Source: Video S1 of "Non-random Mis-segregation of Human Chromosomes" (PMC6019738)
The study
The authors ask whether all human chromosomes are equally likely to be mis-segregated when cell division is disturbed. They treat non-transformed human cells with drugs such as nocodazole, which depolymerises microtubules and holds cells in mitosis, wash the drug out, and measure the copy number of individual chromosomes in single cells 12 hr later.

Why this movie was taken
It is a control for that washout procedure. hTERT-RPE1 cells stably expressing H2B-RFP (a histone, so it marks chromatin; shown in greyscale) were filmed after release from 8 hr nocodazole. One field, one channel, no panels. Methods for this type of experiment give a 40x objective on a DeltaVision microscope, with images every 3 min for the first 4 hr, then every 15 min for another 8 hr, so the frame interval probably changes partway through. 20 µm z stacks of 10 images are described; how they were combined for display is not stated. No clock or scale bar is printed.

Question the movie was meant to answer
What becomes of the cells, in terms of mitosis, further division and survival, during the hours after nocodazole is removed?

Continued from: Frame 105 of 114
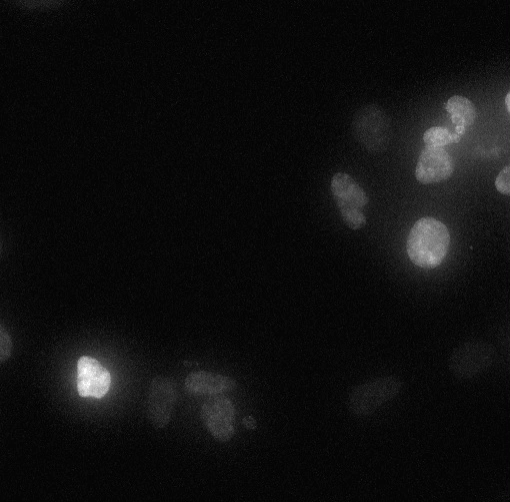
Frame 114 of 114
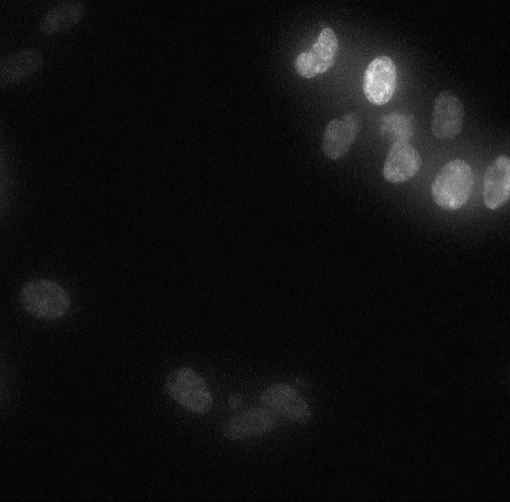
The released cells end the movie, about 12 hr in at the planned intervals, mostly in interphase, migrating with uneven nuclear repair. At the edge where the late mitotic cell was lost, two dim, smooth nuclei of nearly equal size and signal come into view together. They are probably its daughters back in interphase, although they were out of sight in between.

The grossly misshapen nucleus draws its lobes together over about two hours, with its beaded chromatin hanging as a knobbly tail before gathering against the main mass. This favours linked lobes within one cell over a bridge between separating daughters. The constricted column likewise shortens into a notched oval, and the bright notched nucleus rounds up before leaving view.

The lower isolated cell's presumed micronucleus now lies well away from the nucleus it probably accompanied, weakening the tether idea and leaving its parent cell unclear. Among the upper cells, a blurred, irregular chromatin body appears where a dim, round nucleus had gone out of focus. It is brighter than that nucleus was, so the cell may have rounded up to enter mitosis or die, or another cell may have moved over it. It lies far from where the late mitotic cell was lost.

Overall, the mitotic cells present at the start divided within about 70 min. None of their followed daughters clearly divided again, and no clear apoptotic fragmentation appeared, despite persistent nuclear defects. Cells that left view or focus limit this conclusion.

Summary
After nocodazole washout, regrowing microtubules capture kinetochores. When attachment satisfies the spindle checkpoint, APC/C activation frees separase, which parts the sister chromatids. Here, H2B-RFP showed about nine mitotic cells at the start, mostly prometaphase-like or plate-bearing, among a few interphase nuclei. The first split appeared by frame 2. Six more followed by about 30 min, the central cell at about 1 hr, and the edge cell soon after (3 min frames assumed). By about 80 min, no undivided plate remained in view.

Segregation was not always clean: stray chromatin lay between the sets in both isolated cells. Chromatin then relaxed and nuclei re-formed, some lobed, tailed or with small separate bodies. From about 1.5 to 4 hr, daughters apparently respread and crawled, and several nuclei became rounder. The frame interval probably lengthened near frame 81 (about 4 hr). Nearly 7 hr in, a cell that had been in interphase since filming began condensed its chromosomes and stayed condensed for over two hours. It then probably divided at the field edge: two condensed masses appeared there, and two matching dim nuclei came in later. At the end (about 12 hr), the readable nuclei were mostly interphase, and some remained irregular.

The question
The movie answers well for mitotic exit and partly for the rest. The mitotic cells present at the start all separated their chromatids, within about 70 min, and the followed ones re-formed nuclei (frames 1–35). Completed cytokinesis is inferred from daughters moving apart (frames 61–90), as no membrane is marked. No followed daughter clearly entered a second mitosis. The one clear late entry (frame 92) is not an exception: its nucleus can be followed back undivided to frame 1, so it belonged to a cell in interphase at washout. No clear apoptotic fragmentation was seen through frame 114, which suggests good survival. However, cells left view, bodies left focus (including a blurred, irregular one in frames 110–114) and the field is small, so neither death nor a second division can be excluded for every cell.

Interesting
1. Slow alignment did not mean visible error. The lower isolated cell went into anaphase within one frame of showing outlying chromosomes and left stray chromatin, whereas the central cell captured polar chromosomes, waited about half an hour on a plate and split without visible laggards. Extra time may allow correction of merotelic attachments. The upper isolated cell, however, also held a plate for about 15 min and still left a stray piece. Confidence is low: there are few cells, and small laggards could be missed. Test by delaying anaphase briefly with an APC/C inhibitor and scoring laggards with kinetochore markers.

2. Misshapen nuclei changed repeatedly, and several became rounder as cells moved. Cytoskeletal tension on soft new nuclei may contribute. The shape changes are clear, their cause uncertain. Test with lamin and actin reporters and myosin or LINC-complex inhibition.

3. The late mitotic cell stayed condensed unusually long although it was in interphase at washout, suggesting a persistent checkpoint signal, perhaps from residual drug, earlier damage or phototoxicity. In other work, prolonged mitosis can arrest the daughters through 53BP1, USP28 and p53 (PMC4946878), which might also bear on why no released daughter divided again, although 12 hr is too short to tell. Confidence is moderate in the delay, low in its cause. Test by tracking many such cells with a cyclin B reporter and following their daughters longer, comparing untreated and less-illuminated controls.

